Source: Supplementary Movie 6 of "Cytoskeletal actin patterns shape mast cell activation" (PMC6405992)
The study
The authors use high-resolution live microscopy to follow the cortical actin cytoskeleton of rat basophilic leukemia (RBL-2H3) cells, a mast cell model, during activation through the IgE receptor (FCεR). Cells are dropped onto coverglass coated with TNP-BSA and IgE, which activates them on contact.

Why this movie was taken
It belongs to the part that asks which molecules accompany the actin rearrangements, here the actin nucleation factor Arp2/3. One live cell, no drug, stably expressing Lifeact-citrine (cyan, F-actin) and p16 (ARPC5, an Arp2/3 subunit) with a Halo-Tag and TMR dye (magenta); strong signal in both looks whitish. Single two-colour panel showing the basal plane at the glass, by eTIRF-SIM, which lights only about the lowest 100 nm, so a dark area means no signal near the glass, not necessarily no cell. 50 frames, 10 s apart; the printed clock runs from 0 to 490 s. Whether its zero is the moment of first contact is not stated. Scale bar 10 µm.

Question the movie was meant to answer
Where are F-actin and Arp2/3 at the contact with the glass, how do their positions relate, and does either distribution change over time?

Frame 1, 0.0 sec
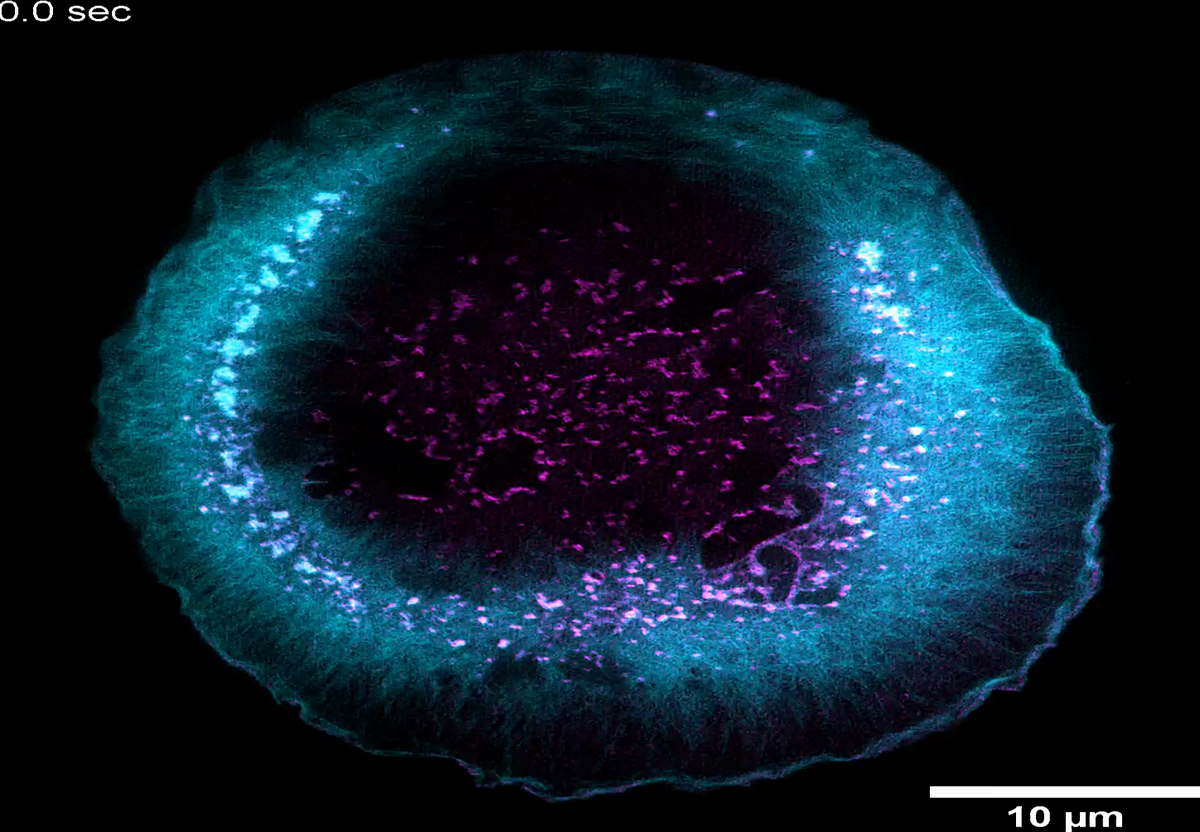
This is a mast-cell-like RBL-2H3 cell, pressed onto a surface that crosslinks its IgE receptors. In mast cells generally, FcεRI crosslinking signals through Lyn and Syk to Rho-family GTPases, and WAVE and WASP proteins then switch on Arp2/3, which branches new filaments off existing ones. This drives spreading, while thinning of the cortical actin is thought to ease granule access to the membrane. The movie asks whether Arp2/3 sits where actin is built or rearranged. Lifeact reports filaments; p16 reports where the complex is, not whether it is nucleating.

The cell is already spread to about 40 µm, so early spreading has passed. F-actin forms a broad peripheral ring of fine, partly radial fibres around a centre almost free of filaments near the glass. p16 is not simply parallel to it: the complex gathers in puncta and clumps along the inner part of the ring, many overlapping dense F-actin, probably branched patches. Both proteins also line parts of the thin, ruffled edge. Across the cleared centre, many p16 puncta and short arcs persist with only a faint Lifeact signal of the same shape, which may be thin actin or bleed-through between the channels. They may be nearly idle or membrane-bound complexes, perhaps on endocytic structures. At the ring's inner border, both markers outline dark holes, possibly membrane lifted off the glass.

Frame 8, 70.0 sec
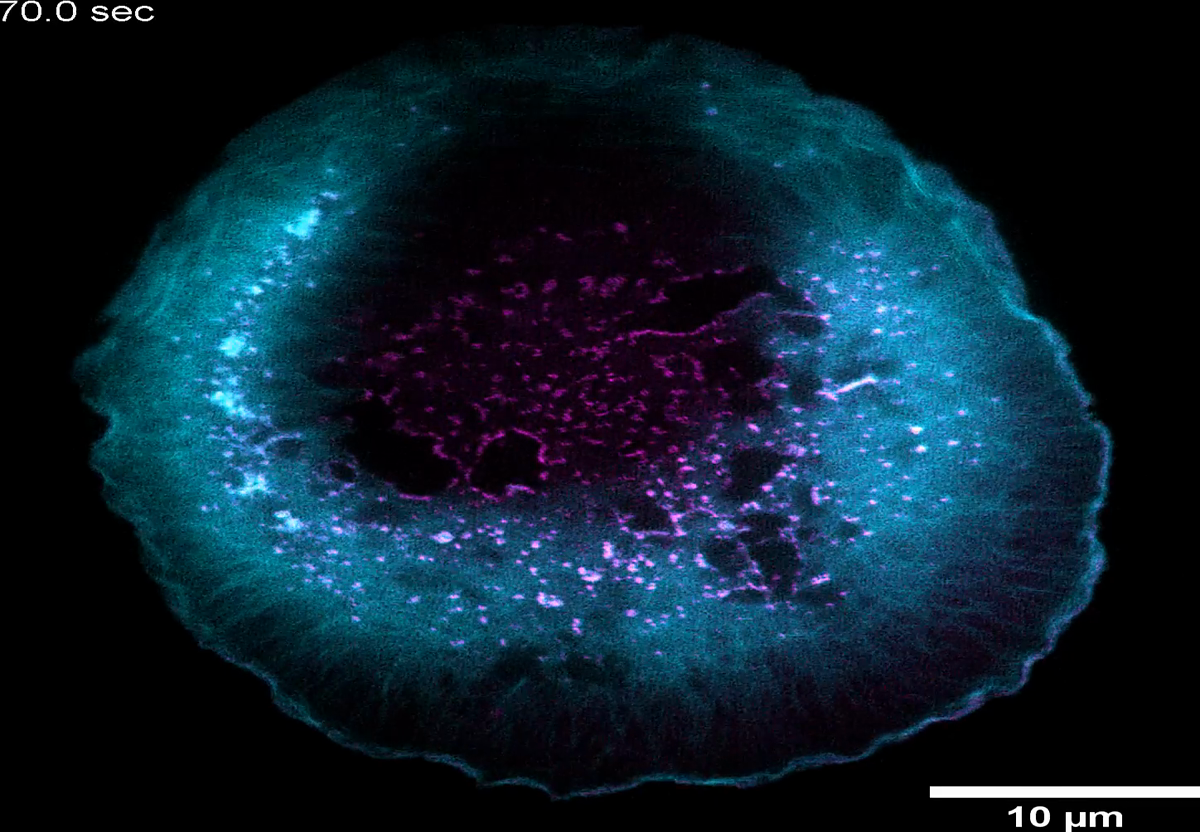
The cell is rebuilding cortical F-actin into the cleared centre, mainly from two sides. The inner border of the Lifeact ring advances by roughly 3–4 µm from below and from the lower right, where p16 puncta were already plentiful, and barely moves on the upper left. Puncta at that front now lie within a fine F-actin mesh, many positive for both markers, while deeper ones keep only their faint Lifeact signal. Arp2/3 is therefore near the glass before a dense mesh is there, so some central complexes may be poised for activation rather than idle. The puncta stay in place while the mesh reaches them, which favours local filament growth over inward transport of the cortex.

The dense patches along the ring's inner part meanwhile shrink or break into smaller puncta, and the right part of the outer ring loses about a third of its Lifeact while the left part holds steady. That is local disassembly rather than bleaching. New dark holes open at the advancing border, and older ones in the centre enlarge. p16 lines many rims, sometimes with little F-actin, suggesting recruitment to curved or lifting membrane. A short rod rich in both markers appears within 20 s and persists. The top and left margins advance by about 1 µm or less, so spreading has not entirely stopped.

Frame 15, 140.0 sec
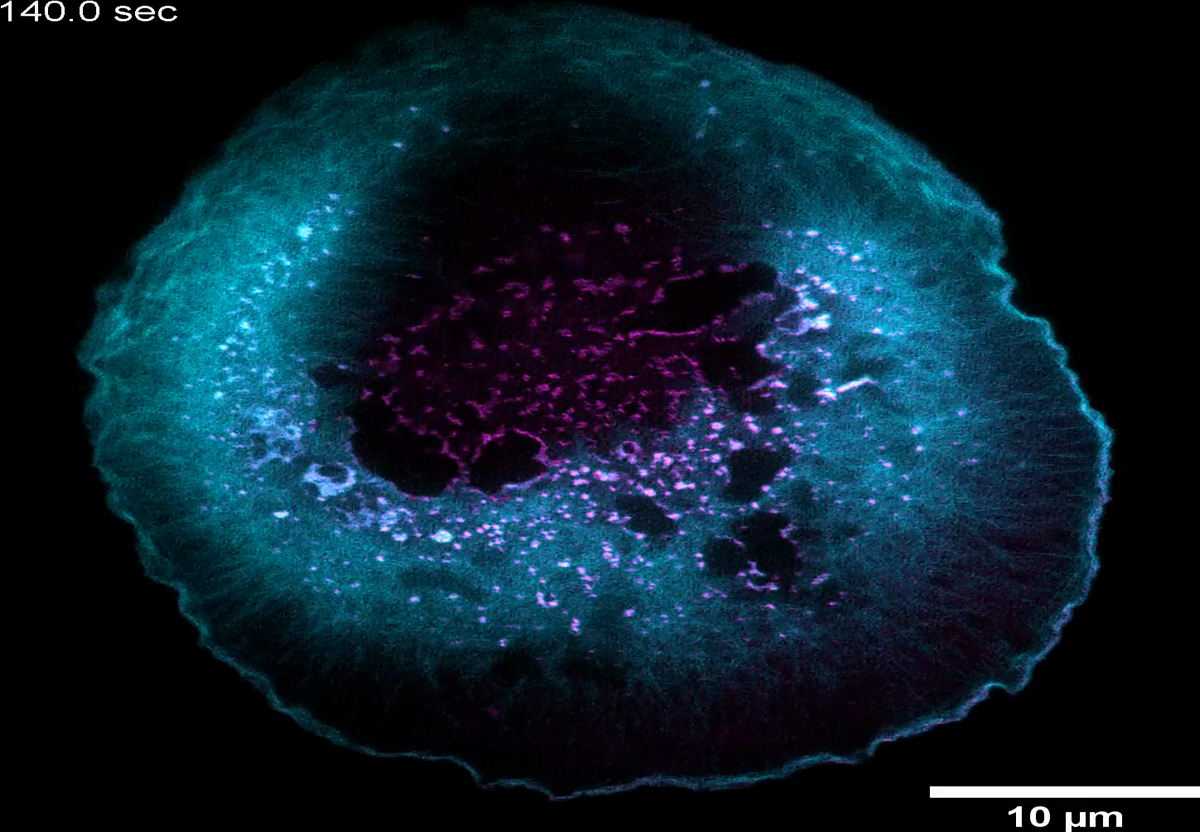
The cell keeps extending cortical F-actin into the cleared centre, and its Arp2/3-rich zone shifts inward with it. At the lower and right inner border, the Lifeact mesh gains roughly another 1–3 µm, and p16 puncta it reaches become positive for both markers. Farther out in the ring, many puncta fade or vanish, and the dense patches on the left dissolve to small spots. Individual puncta do not travel: those that last tens of seconds hold their position. The zone therefore moves by new patches concentrating near the front and old ones disassembling behind it, not by the cortex being carried inward.

Within about 30–50 s, new lacy loops rich in both markers form around small dark holes on the left and right inner borders. This fits branched actin assembling around lifted or invaginating membrane. Nearby, the strands between the lower-right holes break and the holes merge, so not every rim is stabilised. The bright rod persists in the same place while the border moves past it.

Deeper p16 puncta still carry only faint Lifeact, so Arp2/3 presence alone is not sufficient for a filament mesh there. The top margin advances by at least another 1 µm and leaves the field of view.

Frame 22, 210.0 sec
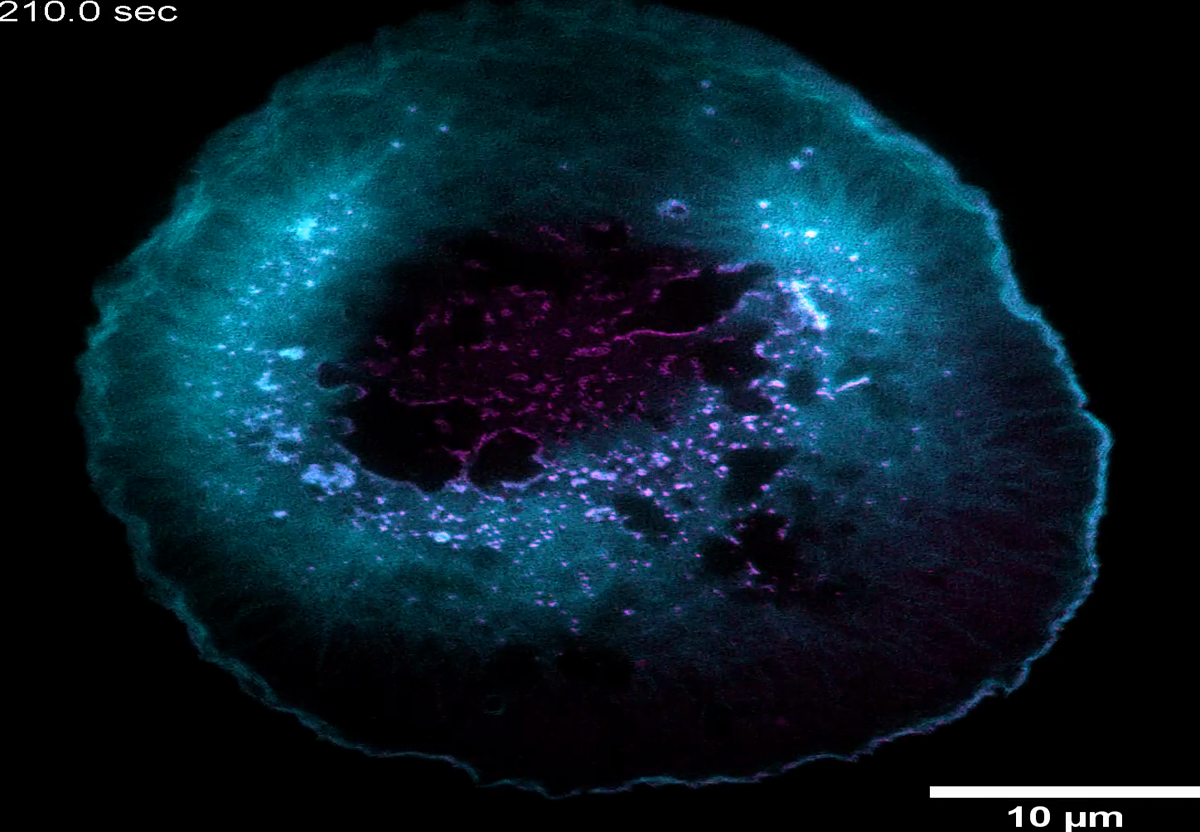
The cell now closes its cleared centre mainly from the top, and this changes the picture. From about 160 s F-actin fills a depth of roughly 3–6 µm of the previously dark upper sector as a fine meshwork, where p16 puncta are few and do not increase, while the puncta-rich lower border barely moves. The earlier link between abundant p16 puncta and actin advance therefore does not hold generally. The fine texture here shows no inward movement fast enough to cover this distance, so formins, diffuse Arp2/3 too weak to see, or a cortex settling back into the thin lit layer are likelier than flow.

Two F-actin-dense foci strengthen at the upper left and upper right, with fibres radiating around clusters of double-positive puncta, a star-like arrangement that probably reflects filaments growing out from local nucleation centres. Beside the right focus, the lacy loops condense into a compact bar. In the last 10 s a ring about 1 µm wide and rich in both markers appears in the newly filled cortex, so Arp2/3 can also arrive after actin. New dark holes begin to open along the upper inner border.

The lower and right outer ring loses most of its F-actin and many puncta, so the cortex is being redistributed rather than only bleached. On the left, holes join and gain p16-lined rims.

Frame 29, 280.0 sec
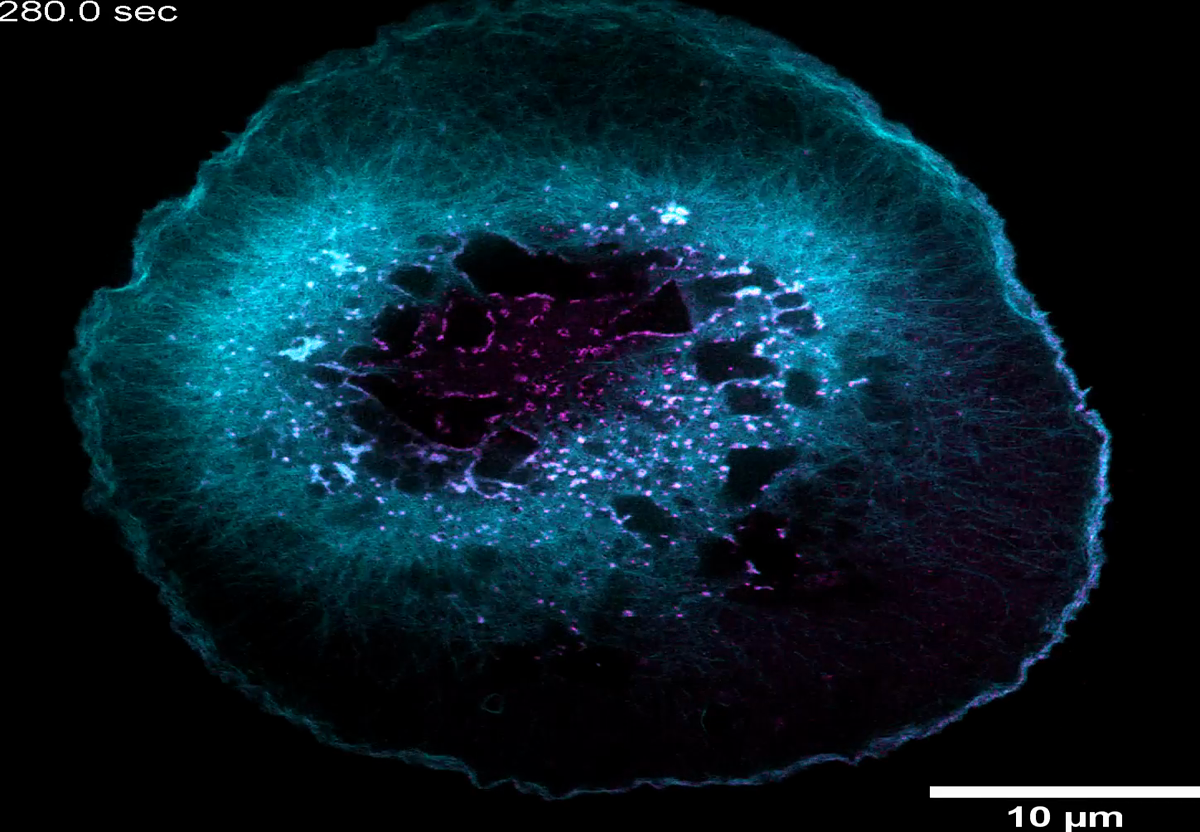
The cell consolidates its rebuilt cortex into a nearly continuous F-actin belt around the centre. The two upper foci become linked by an arc of fine fibres, while the lower-right outer ring stays sparse. Some of this sharpness is probably better focus, but the new pattern is real. p16 puncta now gather along the upper inner border, roughly four times as many by 240–260 s as before, although Lifeact had been rising there since about 160 s, so Arp2/3 puncta join this cortex after the filaments. The small ring there becomes a bright cluster of double-positive spots within about 20 s and persists. In HeLa cells, Arp2/3-dependent actin vortices turn into stars and asters in a similar way [PMC5316839].

On the right, the compact bar reopens into a lattice of holes with double-positive rims, so its condensation was temporary. A large hole widens below the upper arc. At the lower left, a hole forms by 260 s, then fine double-positive strands cross it, perhaps branched actin resealing the cortex as membrane returns to the glass. Around several central holes, the cortex-facing rim carries both markers and the centre-facing rim mostly p16. Local activators or filament stability, rather than Arp2/3 presence, may therefore set where actin accumulates. The lower mesh still creeps inward, and the upper-left margin ruffles and puts out small spikes without net advance.

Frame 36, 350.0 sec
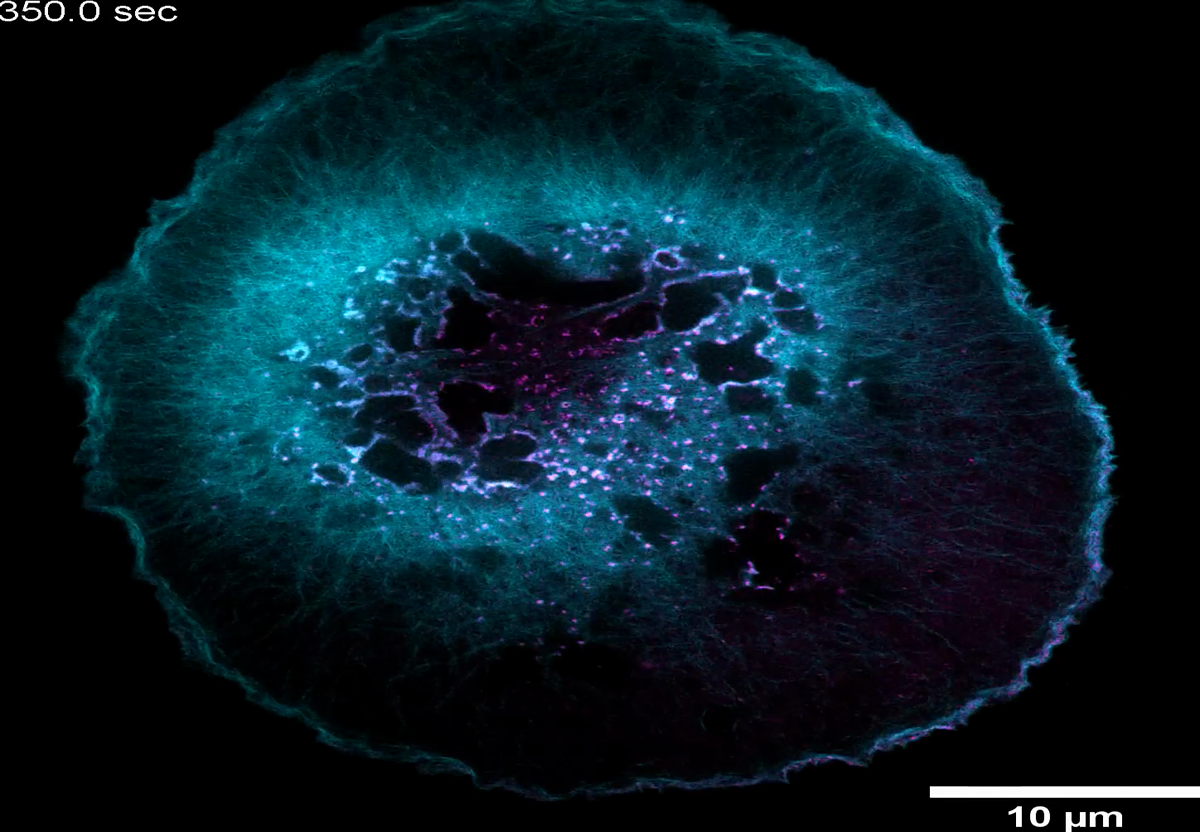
The cell is now partitioning its cleared centre with strands of cortex rather than only advancing a continuous edge. On the left, the inner border becomes a foam-like lattice of holes with double-positive rims, and on the upper right a strand extends across the clearing within about 30 s. Fine, nearly parallel filaments with little p16 also span the centre, and the lower-right mesh creeps inward, narrowing the p16-rich zone.

The strand crossing the lower-left hole carries both markers from the time it is first seen, at about 300 s. It is p16-dominated at first, then Lifeact roughly triples between 320 and 350 s while p16 about doubles. The central rims on the upper left change similarly. Filaments and Arp2/3 therefore build up together on these strands, with actin gaining faster, rather than Arp2/3 waiting on a bare strand. Dimming of the remaining central p16 could be loss or bleaching.

The lower-left hole I suggested was resealing is instead more open, so the earlier strands did not close it. The upper bright cluster fades while a double-positive ring about 1 µm wide appears below it, showing continued turnover.

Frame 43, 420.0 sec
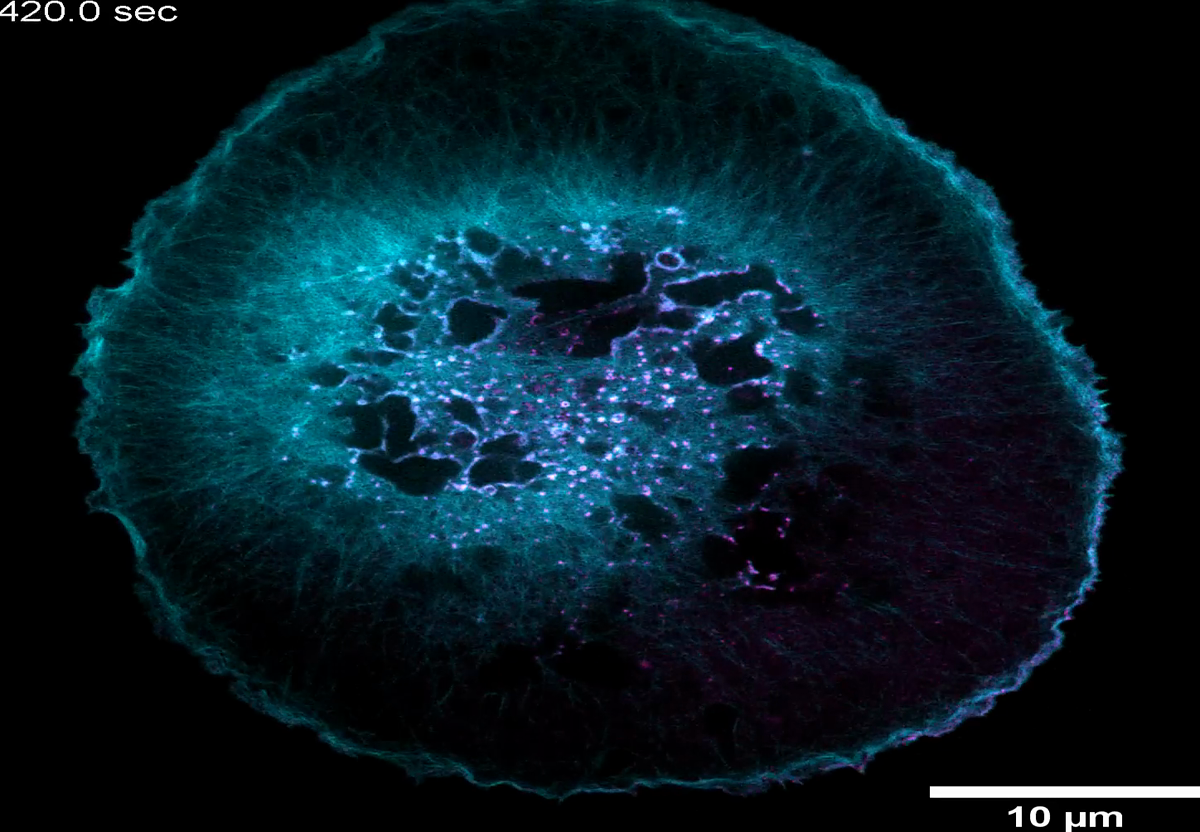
The cell now joins its cortex across the cleared centre. The Lifeact mesh advancing from the lower right meets the left-hand lattice at about 400 s, closing a gap of roughly 7 µm, and only a small p16-rich pocket with sparse filaments remains toward the top. The fine, nearly parallel filaments crossing the centre, themselves poor in p16, thicken into this mesh, and many p16 puncta there become double-positive in place. Some are tiny rings about half a micrometre wide, the size of the Arp2/3-maintained actin vortices of HeLa cells [PMC5316839]. Arp2/3 is thus in place before most of the actin, but the first filaments to span the gap probably come by elongation. Puncta and mesh do not move inward, so bulk flow is unlikely.

The left-central hole shrinks from its edges and is nearly gone by about 400 s, its p16-rich rim giving way to mesh dotted with double-positive puncta. This is clearer evidence of cortical resealing, probably as membrane returns to the glass. The large upper hole also narrows, with strands advancing from its left side, whereas between 410 and 420 s the strand separating two lower-left holes breaks and they merge. In the lower-right hole the p16 clumps carry F-actin themselves, but no mesh grows around them, so nearby Arp2/3 remains insufficient. The upper double-positive ring persists throughout, outlasting the more transient clusters.

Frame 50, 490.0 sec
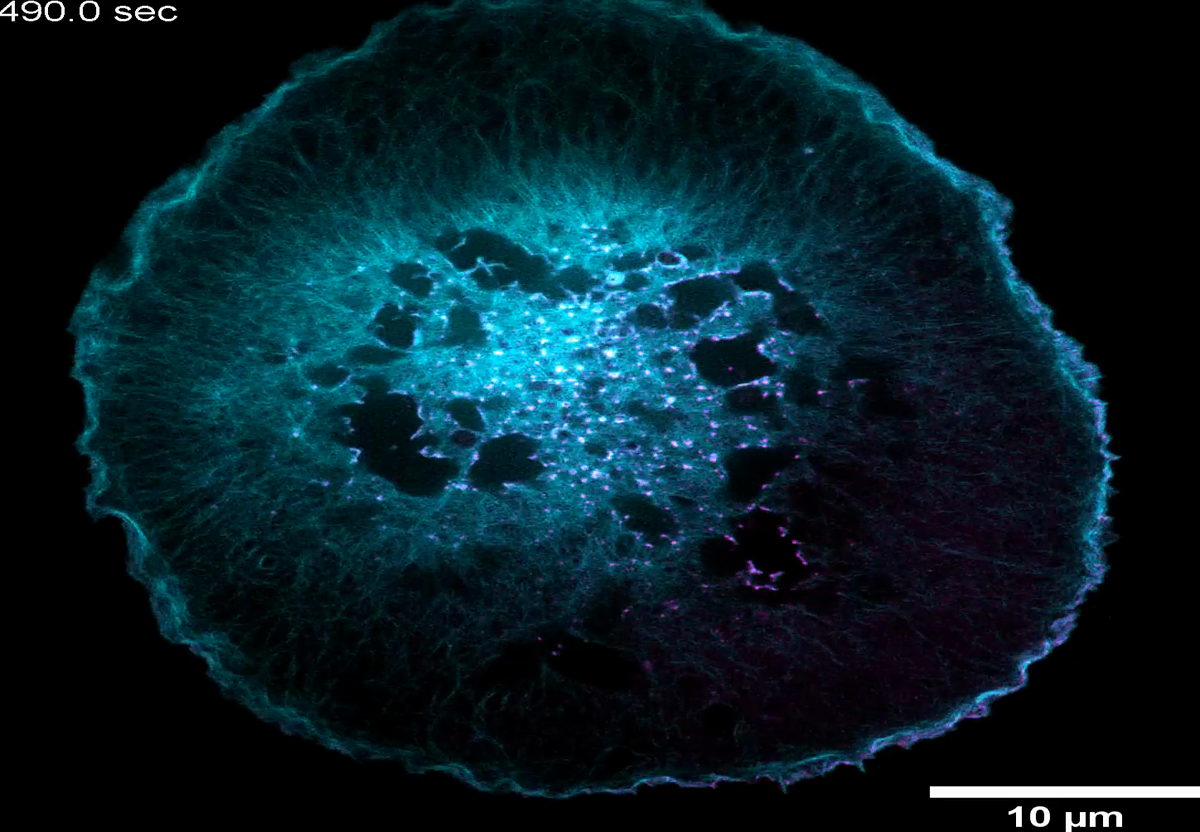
The cell completes its cortex across the centre, which becomes its densest F-actin region while the left part of the ring goes on dimming. Central Lifeact nearly doubles over this interval, continuing a steady rise that began around 390 s just left of centre, too local and too sustained to be focus alone. Nothing is seen to move from ring to centre: the texture on the left and in the middle holds its position, so local assembly with outer disassembly explains this better than inward flow or contraction. The last p16-rich pocket and the central part of the large upper hole fill within about 50 s. Double-positive strands first divide them into a lattice, and dense actin follows by 480–490 s. Arp2/3 again sits there before most local actin.

Healing is uneven. At the upper left, strands of the same lattice break between about 460 and 490 s, leaving a long open hole. The merged lower-left hole keeps widening, from about 8 to 12 µm², as broken ends retract; its rim loses p16 but keeps most of its Lifeact, suggesting tension beating local assembly. At the lower right, double-positive clumps still edge a hole with no mesh inside.

Overall, Arp2/3 and F-actin overlap closely at central puncta and many rims, but neither predicts the other: both redistribute from ring to centre, with Arp2/3 leading in some places and following in others.

